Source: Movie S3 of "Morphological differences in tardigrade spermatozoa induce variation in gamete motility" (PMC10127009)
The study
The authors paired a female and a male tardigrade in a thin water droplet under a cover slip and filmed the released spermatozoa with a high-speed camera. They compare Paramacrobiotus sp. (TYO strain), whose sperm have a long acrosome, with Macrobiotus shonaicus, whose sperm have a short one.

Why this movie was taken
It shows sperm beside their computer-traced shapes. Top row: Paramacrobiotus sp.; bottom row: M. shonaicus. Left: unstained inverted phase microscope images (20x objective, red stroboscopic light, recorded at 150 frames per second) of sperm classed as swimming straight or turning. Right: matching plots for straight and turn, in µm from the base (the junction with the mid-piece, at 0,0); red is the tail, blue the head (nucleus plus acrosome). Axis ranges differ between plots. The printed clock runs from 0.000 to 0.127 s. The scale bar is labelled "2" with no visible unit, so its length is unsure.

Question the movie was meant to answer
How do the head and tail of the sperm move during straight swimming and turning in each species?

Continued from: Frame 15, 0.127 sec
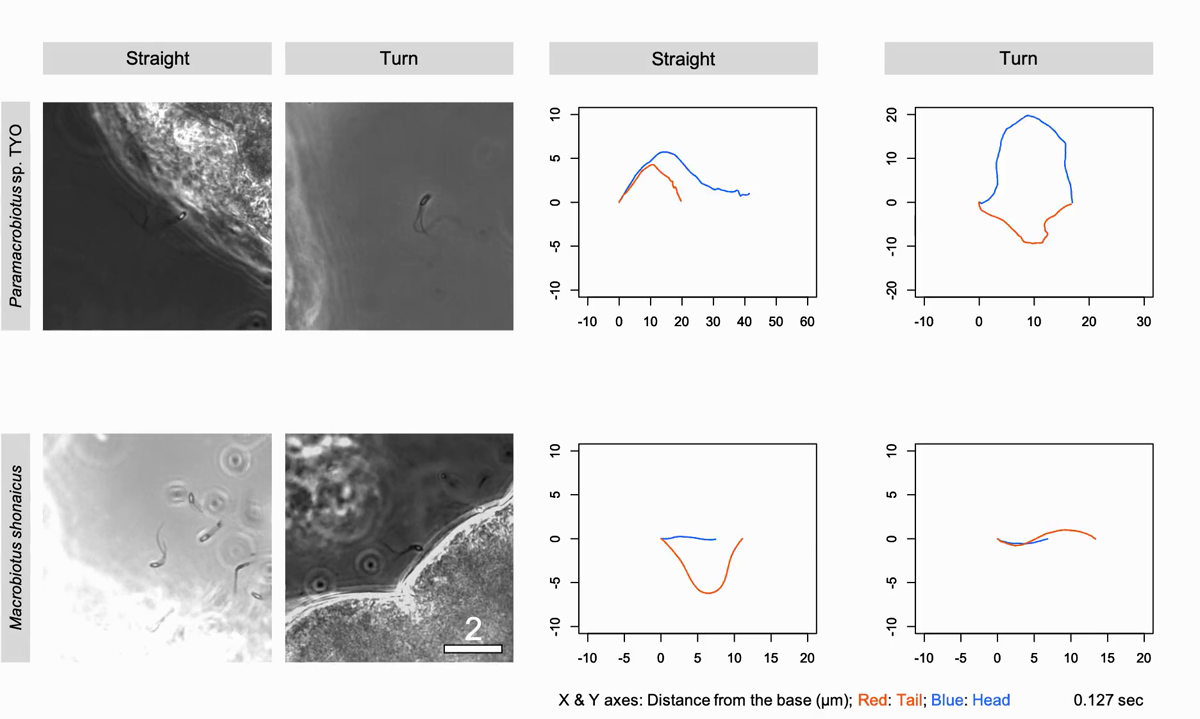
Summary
Tardigrade sperm swim with a beating tail, while the head, joined to it at the folded mid-piece, bends to a degree that differs between the cells shown. Dyneins probably drive the tail, as in other animal sperm. Bends mostly run from base to tip: in straight *Paramacrobiotus*, a trough moved from about 5 to 15 µm between 0.047 and 0.060 s. This cell's long head bent with the mid-piece, and its head bend travelled outward around 0.093–0.107 s while the far part stayed nearly flat. Similar shapes returned about every 20 ms, but from 0.073 s the tail's main crests all lay on one side. In turning *Paramacrobiotus*, the head stayed looped from 0.047 to 0.107 s, then opened into an arch about 20 µm high by 0.127 s as the tail bent the opposite way and the mid-piece pivoted.

The short *M. shonaicus* head stayed nearly straight or bowed slightly. The turning cell's tail raised mostly same-side arches about every 27 ms, including one nearly 7 µm high at 0.073 s, as its mid-piece swung in steps. The straight cell often alternated sides between successive frames and advanced mid-piece first, by roughly 10 µm if micrographs and plots share a scale. Its bends also reached 6 µm, on opposite sides at 0.067 and 0.127 s.

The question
The movie answers this partly. In straight swimming, both tails carry travelling bends. The *Paramacrobiotus* head bends along with the tail (0.027, 0.073, 0.107 s), whereas the *M. shonaicus* head changes little. In *M. shonaicus*, straight and turning differ more in the side of the bends than in their size: large bends fall on both sides in the straight cell (0.067, 0.127 s) but almost always on one side in the turning cell (0.040, 0.073 s). Turning *Paramacrobiotus* bends both its tail and its long head strongly (0.047, 0.127 s).

One cell per condition over 0.127 s cannot establish species differences. Frames at least 7 ms apart, with some missing, may alias the beat, so apparent rates of 37–75 Hz are tentative. The micrographs run about one frame behind the plots, clearly in *M. shonaicus*. The plots do not show whole-cell rotation or fold angle, and some traces suffer from overlap or out-of-plane bending.

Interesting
1. The folded mid-piece appears to lead, with head and tail both trailing, most clearly in straight *M. shonaicus*. Other work reports that in this family the tail is lost soon after sperm enter the female, and that sperm stored in a spermatheca are straightened (PMC9201749). The folded, beating form may therefore serve mainly to reach the female's opening, with the head unfolding later. I am fairly confident of the leading end, but not of its role. Filming sperm as they enter the female, with a labelled acrosome, would test this.

2. The long *Paramacrobiotus* head carries bends outward from the mid-piece. A flexible head rocked by the tail could do this, and its drag could alter thrust or steering. The bends are clear, but passive bending is only moderately likely, because some grew on the way. Cutting off the tail by laser, or comparing the shapes with an elastic-filament model, could separate passive from active bending.

3. The straight and turning *M. shonaicus* cells make bends of similar size, so steering may depend on whether bends balance across the two sides. Calcium sets such flagellar asymmetry in sea urchin and ascidian sperm (PMC10061002) and might do so here. Confidence is low, from one cell each. Longer, faster recordings with calcium manipulation would test it.

